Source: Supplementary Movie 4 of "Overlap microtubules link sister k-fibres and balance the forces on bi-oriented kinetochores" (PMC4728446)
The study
The authors use a laser to cut one outermost k-fibre (the microtubule bundle that ends at a kinetochore) in living metaphase cells, and film the microtubules and kinetochores to learn how they are organised and how forces act on them.

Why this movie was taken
It looks at growing microtubules around the outermost pair of sister kinetochores. The cell is a human U2OS cell. Green is 2xGFP-EB3, which marks the plus ends of growing microtubules. Magenta is both mCherry-CENP-A (kinetochores) and mCherry-tubulin (microtubules), so the two share one colour. Single panel. The matching still images were taken 0.77 s apart, with the cut made to the right of the outermost kinetochore pair. The printed clock runs from 0 to 75 s; the caption does not say whether 0 s is the moment of the cut, or whether the cut falls within the movie. Scale bar 1 µm.

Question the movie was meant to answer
Where do growing microtubule ends appear relative to the outermost sister kinetochores, and how do they move?

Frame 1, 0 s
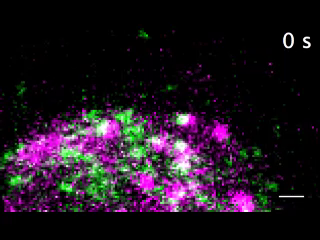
This is the edge of a metaphase spindle, where each chromosome's sister kinetochores face opposite poles and each binds a k-fibre. Microtubule plus ends embed in the kinetochore, so growth or shrinkage there lets it move while staying attached; in other work, a bridging fibre of overlapping antiparallel microtubules links the two sister k-fibres (PMC5845649). Cutting the outermost k-fibre removes its pull from one pole, showing what still connects and moves the pair. EB3 binds only growing plus ends, so it reports where tubulin is being added.

The spindle is actively growing microtubules: EB3 patches fill its body, and a few lie outside it, probably on astral microtubules. The compact spots in the shared CENP-A/tubulin channel are probably kinetochores, and the outermost two, about 1.3–1.4 µm apart, are plausibly the sister pair. EB3 is concentrated on the inner of these two, toward the denser part of the spindle, while its partner has little. That fits k-fibre plus ends growing at one sister and not the other, although EB3 on a passing non-kinetochore microtubule or a slight channel offset could look similar. Tubulin is sparse beyond the partner, but one frame cannot show whether the k-fibre has been cut, nor which way any end is moving.

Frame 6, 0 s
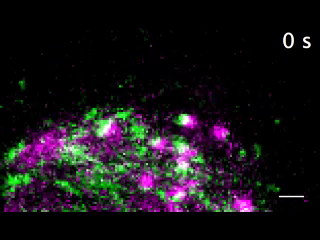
The sister pair holds still while growing microtubule ends turn over around it, as expected over less than a second (the clock still reads 0 s). EB3 persists on the inner sister, on the side facing the dense spindle, where its k-fibre's plus ends should sit, and the outer sister still has little. A persistent spot makes a passing microtubule less likely and favours tubulin being added at that sister. Other kinetochores show EB3 offset to the same side, so a channel shift may exaggerate the position, but it cannot explain the sister that lacks EB3.

Elsewhere EB3 patches are rearranged, some into short streaks along the spindle. Two patches outside the spindle vanish, probably because growth stopped or the ends left focus. At the probable growth speed of 10–20 µm/min, an end would advance only 0.1–0.3 µm in 0.77 s, so two time points cannot establish directions. The sisters' spacing is unchanged, giving no sign of a response to a cut.

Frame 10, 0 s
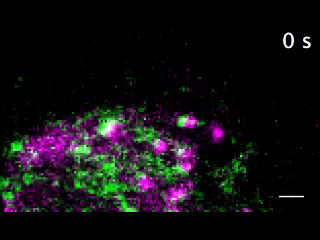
The outermost k-fibre has probably just been cut, which would make 0 s roughly the moment of the cut, as it is in the paper's other cutting movies. Tubulin signal in the cut half falls to about a fifth between neighbouring time points, while the uncut half barely changes and EB3 on the cut side falls only by a third. A bright kinetochore-like spot deeper on that side disappears too. Severing one fibre cannot remove a kinetochore marker or tubulin from half a spindle, so bleaching or a focus shift must account for most of this loss, and whether the fibre was also severed has to be judged from how the kinetochores move. Diffuse EB3 is present farther out; because EB3 exchanges rapidly at growing ends, it would return there before tubulin does.

The sisters draw together by less than 0.1 µm, mainly through inward movement of the outer one, to about 1.2 µm. This is at the limit of measurement, but it is what lost tension would produce. Neither sister collapses into the spindle, so something still holds the pair.

The inner sister keeps its EB3. A faint new EB3 spot lies between the sisters, possibly a bridging-fibre plus end growing past them, though a single appearance gives no direction.

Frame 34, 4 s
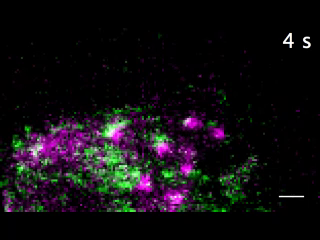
A growing microtubule end is creeping across the gap between the outermost sisters. The EB3 spot that appeared just past the inner sister persists at every time point, fading and brightening, and advances about 0.2 µm toward the outer sister by 4 s. That is 3–6 µm/min, slow for a free plus end, and its path runs along the spindle-external side of the gap. A bridging-fibre microtubule rooted in the uncut half would grow this way; a microtubule growing at the outer sister's stub would not start here.

EB3 on the inner sister weakens by about half, so tubulin addition there has probably slowed, though its ends could also have shifted focus. Meanwhile EB3 gathers beside a deeper kinetochore, suggesting that k-fibres switch growth individually. In other human cells, a k-fibre's microtubules grow and shrink side by side, so a kinetochore's EB3 reports only the balance (PMC4457160).

The outermost sisters stay about 1.2 µm apart with no further approach, and tubulin has not returned beyond the outer one. If the fibre was cut, the pair is still held in place.

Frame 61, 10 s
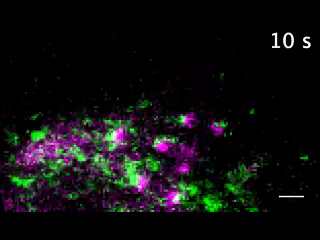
The growing end in the gap reaches the outer sister and begins to pass it. Its EB3 advances from mid-gap at about 5 s to the outer sister's spindle-external edge at 8–9 s, and lies on its outward face by 10 s, a continuous path averaging about 6 µm/min. The EB3 now on the outer sister is therefore mainly an end that came from the uncut side, as a bridging microtubule would, rather than tubulin adding to the leftover stub, although a few stub ends could be hidden beneath it. The inner sister keeps EB3 on its poleward side, so its k-fibre is still adding some tubulin.

The outer sister has also started to move away from the spindle body, by about 0.2 µm between 5 and 10 s, while the inner one moves less than half as far. This turning is the first mechanical sign that its k-fibre was cut. The sisters stay about 1.2 µm apart, so the pair is still being held.

Deeper on the cut side, EB3 patches brighten while tubulin stays faint. Microtubules evidently grow there, which supports bleached tubulin contributing to the dark region.

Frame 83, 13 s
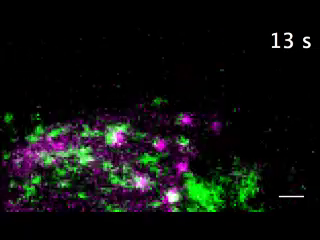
The growing end leaves the outer sister behind. Its EB3 stands on the outward face at 11–12 s, about 0.4 µm past the kinetochore's centre, and fades at 13 s. The outer sister's loss of EB3 is therefore the departure of a passing end, not the end of a burst of stub growth. The outer sister's CENP-A also dims, so it may be tilting out of focus. Inner-sister EB3 falls by about half at 11–12 s, then partly returns on its poleward side, suggesting intermittent growth. The sisters remain about 1.2 µm apart, still held, and the outer one continues slowly outward.

Another growth track appears at the next kinetochore inward. EB3 beside it separates and advances toward the cut side by roughly 0.4 µm in 3 s, about 8 µm/min. This is probably a non-kinetochore microtubule, perhaps a bridging one, growing past it.

Deeper on the cut side, EB3 brightens and spreads while tubulin stays dark. Growing ends are accumulating there, probably in a partly bleached but still active spindle half, though focus drift could add to the gain.

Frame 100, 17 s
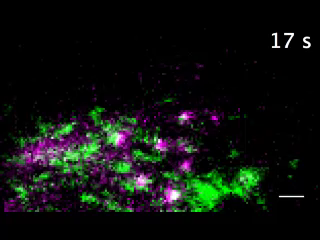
The outermost pair pivots outward without relaxing, the response expected when one k-fibre has lost its hold on its pole. Between 13 and 17 s the outer sister swings another 0.3 µm away from the spindle body while the inner one moves under 0.1 µm, turning the pair's axis by about 10°; spacing stays 1.2 µm. In related cutting experiments the sisters, stub and bridging fibre move outward together (PMC5845649).

The growing end that passed the outer sister reappears as faint EB3 about 0.5–0.8 µm beyond it, still heading outward. It dims around 13–15 s, so a second microtubule on the same path is possible. The outer kinetochore itself has no EB3.

The inner sister regains EB3 at 16–17 s, now overlapping CENP-A, consistent with another bout of tubulin addition at its k-fibre ends. Just outside it, one EB3 spot moves toward the cut side by about 0.4 µm in 4 s, roughly 6 µm/min, probably marking a peripheral non-kinetochore microtubule.

Deeper on the cut side, EB3 stays high and its far cluster becomes more compact, with only a trace of tubulin-channel signal. It could mark a pole or another site of concentrated growth, but no kinetochore is visibly drawn toward it.

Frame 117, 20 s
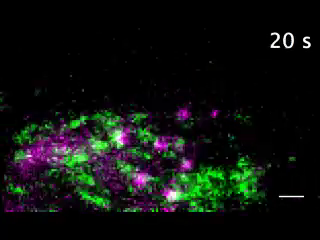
The first growing end completes its passage toward the cut side. Its EB3 brightens about 0.9 µm beyond the outer sister at 18 s and reaches about 1.1 µm beyond by 19–20 s before fading. Traced back, its path runs through the outer sister at 8–10 s to the gap at 1 s, roughly 2 µm in 19 s or 6 µm/min. If a second microtubule took over where the signal was faint, it followed the same line. In uncut U2OS spindles, EB3 spots that cross between sisters and continue toward the other pole mark bridging microtubules, though they move faster, 16–19 µm/min (PMC7924949). An end with its minus end toward the uncut half is not a stub growing at its kinetochore.

The inner sister's latest bout of growth ends: its EB3 overlaps CENP-A at 17 s, slips to the spindle-facing side by 18 s and is almost gone by 19–20 s.

The pair moves another 0.1 µm outward while deeper kinetochores stay put, and remains 1.2 µm apart, so it is still held. Deeper on the cut side, growing ends become less concentrated by 20 s, while tubulin stays dark.

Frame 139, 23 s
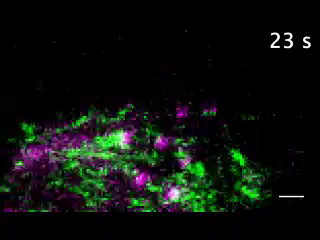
A second growing end crosses the gap between the outermost sisters toward the cut side. EB3 leaves the neighbourhood of the inner sister at 19–20 s, lies mid-gap at 21 s, and reaches the outer sister's inward, lower side at 23 s, visible at each time point. It advances about 0.6 µm in 3–4 s, about 9 µm/min. A microtubule growing in that direction has its minus end toward the uncut half, as expected for a bridging microtubule and not for the outer sister's stub. It runs beneath the pair's axis, whereas the first end ran above it, so they are probably different microtubules of one bundle. The pair stays about 1.2 µm apart; the outer CENP-A blurs, limiting precision.

In the uncut half, an EB3 patch advances about 0.5 µm toward a deeper kinetochore, while EB3 behind that kinetochore forms a continuous band. Growth along or beside its k-fibre probably continues. On the cut side, EB3 thins into separate clusters; without tubulin recovery, reduced growth and focus drift cannot be distinguished.

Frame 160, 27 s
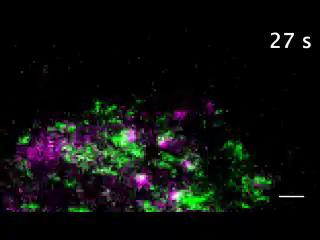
The second growing end passes the outer sister. Its EB3 overlaps that kinetochore at 23–25 s, dims but stays visible, and lies about 0.3 µm beyond it by 27 s. From the inner sister's side to here it covers about 1.2 µm in 7–8 s, 9 µm/min, with no break in the track. Two ends have now taken the same route, which makes a bridging bundle rooted in the uncut half the likeliest path. The inner sister stays almost free of EB3, so few of its k-fibre ends are growing. It edges 0.1 µm toward its pole and the outer one follows, the pair still about 1.2 µm apart and slowly turning.

The next kinetochore inward gains EB3 on its spindle-facing side around 27 s, while EB3 persists behind its neighbour in the uncut half, again showing unsynchronised growth.

On the cut side, an EB3 streak lengthens by about 0.3 µm toward the spindle middle and the outermost pair at 25–26 s, then breaks up. It may be a microtubule growing from the cut-side pole, but no contact with the outer sister is visible.

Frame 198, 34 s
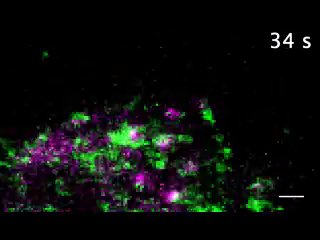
The outermost pair drifts toward the uncut half as a linked unit. Both sisters move about 0.3 µm over 7 s (roughly 2–3 µm/min), while deeper kinetochores barely move, arguing against whole-spindle drift. Their spacing stays near 1.2 µm, so the pair is neither relaxing nor separating. The inner sister still lacks sustained EB3, so its k-fibre plus ends are probably shortening and drawing it poleward. The outer sister follows, pulled through centromeric chromatin or carried with a bridging fibre.

EB3 builds just below and outward of the outer sister at 33–34 s, with scattered spots between it and the cut-side pole. These could be ends growing past or from the stub, or microtubules arriving from that pole; no continuous track identifies their direction.

At the next kinetochore inward, EB3 builds on its cut-facing side, then a streak separates, advancing roughly 0.3–0.4 µm between 33 and 34 s. This repeats the earlier outgrowth, probably by a non-kinetochore microtubule.

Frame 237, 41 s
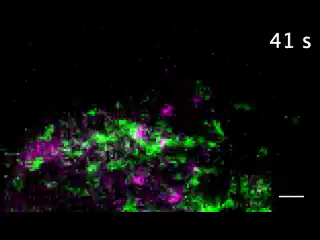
The outermost pair keeps moving toward the uncut half, and the outer sister swings outward again. The inner sister shifts 0.2 µm poleward; the outer one follows by 0.1 µm but also moves another 0.2 µm away from the spindle body, and spacing is about 1.2–1.3 µm. The inner sister still lacks EB3, so its k-fibre plus ends are probably shortening while attached, and something still makes the outer sister follow.

A deeper kinetochore in the uncut half behaves oppositely. It carries heavy EB3 on its poleward side and shifts about 0.2 µm away from its pole, toward the next kinetochore inward. This fits a k-fibre lengthening at its plus ends. The two were about 2 µm apart at the start and have closed to 1.1–1.2 µm, so they are probably not sisters. EB3 persists between them, and from 39 s a row of it extends about 2 µm into the cut half, probably marking bridging or other non-kinetochore microtubules.

A faint EB3 spot crosses part of the outermost gap toward the outer sister at 37–39 s. EB3 that lay on the outer sister now stands 0.4–0.5 µm beyond it. Farther out, another streak advances outward about 6 µm/min. All three head for the cut side. Tubulin there stays dark.

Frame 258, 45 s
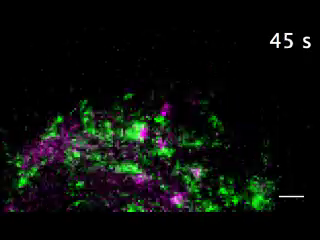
Growing ends gather beneath the inner sister of the outermost pair rather than at its k-fibre. A patch forms at about 44 s on its spindle-facing side and is still there at 45 s, but it lies about 0.35 µm from the kinetochore, whose own EB3 stays low. Ends on a bridging or other neighbouring microtubule fit this better than renewed k-fibre growth. The pair moves less than 0.1 µm toward the uncut half and stays 1.3 µm apart, so its poleward drift has at least slowed, though 4 s is short for judging that.

The growing k-fibre next inward offers a comparison. EB3 condenses on the poleward side of the uncut-half kinetochore, which moves another 0.1 µm away from its pole, bringing it from about 1.1 to 0.9 µm from its neighbour. That fits plus-end lengthening; because the two are probably not sisters, it says nothing about centromere tension.

Below them, an EB3 cluster lengthens along the spindle toward a deeper kinetochore, its front gaining 0.3–0.4 µm in 2 s (about 10 µm/min). EB3 outside the outer sister fades.

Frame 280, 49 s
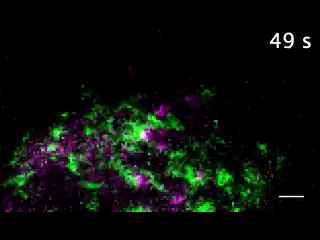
A growing microtubule end probably passes beneath the outermost pair toward the cut side. EB3 just under the inner sister at 45–46 s shifts outward, its leading part gaining about 0.5 µm over 3 s (roughly 10 µm/min). It ends about 1 µm below the outer sister rather than on it, so it is more likely a bridging or other non-kinetochore microtubule than stub growth, though neighbouring spots could be exchanging places. Some EB3 lies on the inner sister's poleward side by 49 s, but the pair has not moved back and stays about 1.3 µm apart.

Next inward, EB3 now overlaps the uncut-half kinetochore, which keeps moving away from its pole by about 0.1 µm; its distance to its neighbour narrows from about 0.9 to 0.75 µm. Its k-fibre is probably still lengthening. Deeper, EB3 condenses along the poleward side of another kinetochore while a fainter streak appears on its cut-facing side, suggesting k-fibre growth alongside passing ends. The far cut-side cluster disperses, with no clear tubulin recovery.

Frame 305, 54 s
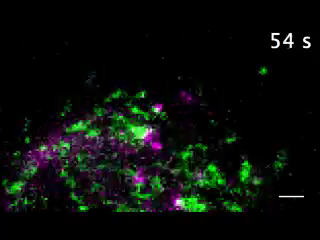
The inner sister of the outermost pair regains EB3, so tubulin addition may be resuming at its k-fibre ends. An EB3 patch sits just poleward of and below it at about 51 s, then overlaps its CENP-A through 52–54 s, although a passing bridging-fibre end could look similar. Growth has not pushed it back: both sisters end about 0.1 µm closer to the uncut half, still 1.2–1.3 µm apart. Whatever links them is still holding. The outer sister stays nearly free of EB3 and is now at its farthest from the spindle body, about 1.4 µm outward of where it began. The streak beneath the pair fades by 51 s.

Next inward, EB3 remains heavy on the poleward side of the uncut-half kinetochore, and its distance to its neighbour falls to about 0.55 µm as both converge, probably through continued k-fibre lengthening. That is less than half the outermost sisters' spacing, further evidence that these two are not sisters.

Deeper, one kinetochore loses its poleward EB3, while another gains it on its cut-facing side, suggesting that k-fibres in the cut half can still grow.

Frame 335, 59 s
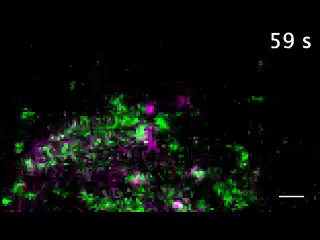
The outermost pair moves on toward the uncut half as a unit. Both sisters shift about 0.25 µm (about 3 µm/min) and stay 1.3 µm apart, still linked. EB3 overlaps the inner sister on and off until about 55 s, then nearly disappears, so the growth that seemed to resume by 54 s was brief or came from a passing end. Shortening at its attached plus ends would explain the movement. The outer sister also begins to return, dropping about 0.1 µm toward the spindle body.

From 55 s small EB3 spots leave the region below the inner sister and enter the lower part of the gap, the foremost past the middle by 59 s and heading for the outer sister. They are probably further bridging ends.

Next inward, EB3 emerges on the cut-facing side by 56 s, advances about 0.2 µm, then holds position, probably a non-kinetochore microtubule growing past and pausing. These two kinetochores now lie nearly across the spindle axis, about 0.5 µm apart.

Two deeper kinetochores gain overlapping EB3, while another loses most of the EB3 on its cut-facing side, so growth remains unsynchronised.

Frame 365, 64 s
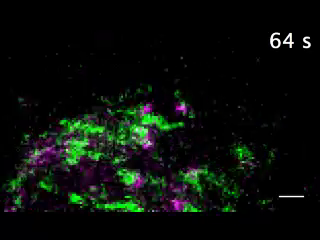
Growing microtubule ends return around the outermost pair without relaxing it. EB3 spots from the lower gap reach the outer sister at 60 s, overlap its CENP-A at about 61 s, and are down to about half by 62–63 s. Because ends were approaching through the gap just before, passing bridging ends are likelier than stub growth, which cannot be excluded.

At 64 s, an EB3 streak beneath the pair reaches from near the inner sister to below the outer one. Its front gains about 0.5–0.7 µm in roughly 1 s, too fast for one growing end, so several ends or a microtubule entering focus is likelier. Its path fits bridging microtubules, but does not prove their direction. The outer sister swings back about 0.25 µm toward the spindle body, while spacing is near 1.35 µm, so the pair remains held.

A deeper kinetochore in the uncut half builds strong EB3 on its poleward side from about 60 s, probably k-fibre growth, but barely moves. EB3 also condenses farther poleward. The cut-side cluster thins, with no tubulin recovery.

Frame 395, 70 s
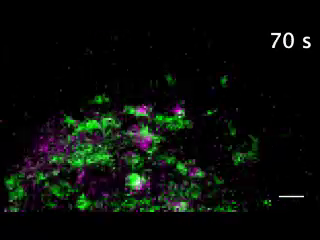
Growing microtubule ends persist beneath the outermost pair and shift toward the cut side, further support for a bridging bundle there. The EB3 streak breaks into segments and re-forms, while its rear leaves the inner sister and its front gains about 0.2–0.3 µm in 6 s. By 70 s it lies just under the outer sister. That net shift is slow for one continuously growing end, so several ends probably start and stop along one bundle. A separate EB3 spot appears beyond the outer sister at about 68 s and lies more than 1 µm past it by 70 s, too quick for one end over part of this time but again outward. Plus ends heading outward do not fit stub growth.

The inner sister carries EB3 on its poleward side, strongest at about 67–69 s, suggesting renewed k-fibre growth, though the streak nearby adds to it. The pair still edges 0.15 µm toward the uncut half, about 1.4 µm apart, so this growth has not reversed its drift or relaxed it.

Next inward, kinetochore EB3 falls sharply by 70 s, whereas a deeper kinetochore's poleward EB3 condenses onto it without clearly moving it. Growth remains unsynchronised, and tubulin stays dark on the cut side.

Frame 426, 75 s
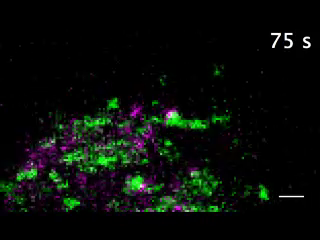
Growing ends beneath the outermost pair now extend past the outer sister toward the cut side, the strongest outward growth in the movie. The front of the EB3 streak advances slowly until about 73 s, then gains roughly 0.5 µm by 75 s (about 14 µm/min, a normal growth speed). A separate patch ahead of it moves outward too, ending about 2 µm beyond the outer sister. Plus ends leading away from the outer kinetochore fit bridging microtubules rooted in the uncut half, not a stub growing at its kinetochore. EB3 also overlaps the outer sister from about 70 s, so some stub growth may occur alongside.

The inner sister loses its EB3 by about 73 s, so its renewed growth was brief. Both sisters shift 0.2 µm toward the uncut half (about 3 µm/min), still 1.4 µm apart. The inner k-fibre is probably shortening at its plus ends while the outer sister follows, still linked. The outer sister has come 0.5–0.6 µm back toward the spindle from its farthest point; this outward swing and return is what a severed k-fibre produces in other work (PMC5845649), so the fibre was probably cut even though much of the dark region is bleaching.

A deeper kinetochore keeps heavy poleward EB3 without moving, and the next pair blurs, probably leaving focus.

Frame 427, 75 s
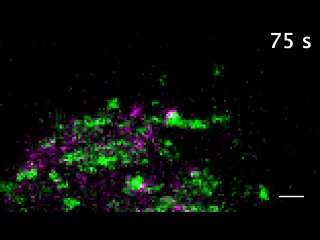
The spindle shows no visible change: the same EB3 patches and kinetochores stay in place and the clock still reads 75 s. EB3 signal normally rearranges within a second or so, so this is the same time point shown again, and it is not evidence that microtubule growth paused.

The final state therefore stands. The outermost sisters remain about 1.4 µm apart, with EB3 on the outer sister's lower side, in a streak reaching about 1 µm beyond it, and in a separate patch about 2 µm beyond, all toward the cut side, while the inner sister has almost none. Growing ends past the outer kinetochore fit bridging microtubules from the uncut half, and the maintained spacing fits a link that still holds the pair under tension. Both remain inferences: the final streak contains several unresolved ends, and the missing cut-side tubulin is at least partly bleached.

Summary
In a metaphase spindle, k-fibres hold sister kinetochores toward opposite poles, and other work shows bridging microtubules joining sister k-fibres. EB3 reports tubulin addition at plus ends. Near 0 s, tubulin across the cut half goes dark. That loss also takes a kinetochore, so much of it is bleaching or focus, but the movement that follows fits a severed fibre: the outer sister swings away from the spindle body from about 8 s, reaching 1.4 µm at about 53 s, then comes partly back. The outermost sisters draw in from about 1.3 to 1.2 µm but do not collapse. They also drift toward the uncut half from about 10 s, steadily at 2 µm/min from 27 s, ending nearly 2 µm from their start, while their spacing rises slowly to 1.4 µm. The inner sister carries EB3 only intermittently, and its k-fibre is probably shortening at its plus ends. Growing ends repeatedly cross the gap toward the cut side (1–20 and 19–28 s most clearly), and most EB3 on the outer sister comes with them. From 64 s growing ends gather beneath the pair, and by 75 s they extend well past the outer sister. A k-fibre next inward grows instead, its kinetochore moving 1.4 µm away from its pole.

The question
Largely answered. Growing ends appear on the inner sister's poleward side, between the sisters, beneath the pair and beyond the outer sister. Those that can be followed move one way, from the uncut half, through the gap, past the outer sister and on toward the cut side. One EB3 track covers 2 µm in 19 s (about 6 µm/min), dimming near 13–15 s; a second takes 8 s (about 9 µm/min) without a break; the streak's front gains 0.5 µm at 73–75 s. No comparable track runs the other way. In uncut U2OS spindles the same crossing path identifies bridging microtubules, though at 16–19 µm/min (PMC7924949). Stub growth beneath these passing ends, at 32–36, 60–61 and 70–75 s especially, remains possible.

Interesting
First, growth through the gap is one-way, although a bridging fibre is antiparallel. Cutting may have removed microtubules rooted at the other pole, leaving only those from the uncut half. Confidence is moderate for the pattern, low for the cause, since focus could hide ends. Test by counting crossings in both directions before and after cuts, and around uncut pairs.

Second, EB3 in the deeper cut half rises about fourfold between 1 and 18 s, then falls back by about 35 s. Damage could have created new growing ends or redistributed tubulin. Confidence is low, since focus drift could do this. Test with z-stacks and matched laser exposure beside the spindle.

Third, EB3 load does not predict movement. Two uncut-half kinetochores carry heavy poleward EB3, but one advances 1.4 µm and the other barely moves. In other cells k-fibres mix growing and shrinking ends, and EB3 bursts move kinetochores little (PMC4457160); poleward flux could also balance growth. Confidence is moderate for the pattern and low for the cause. Test with photoactivated tubulin marks while reducing flux.

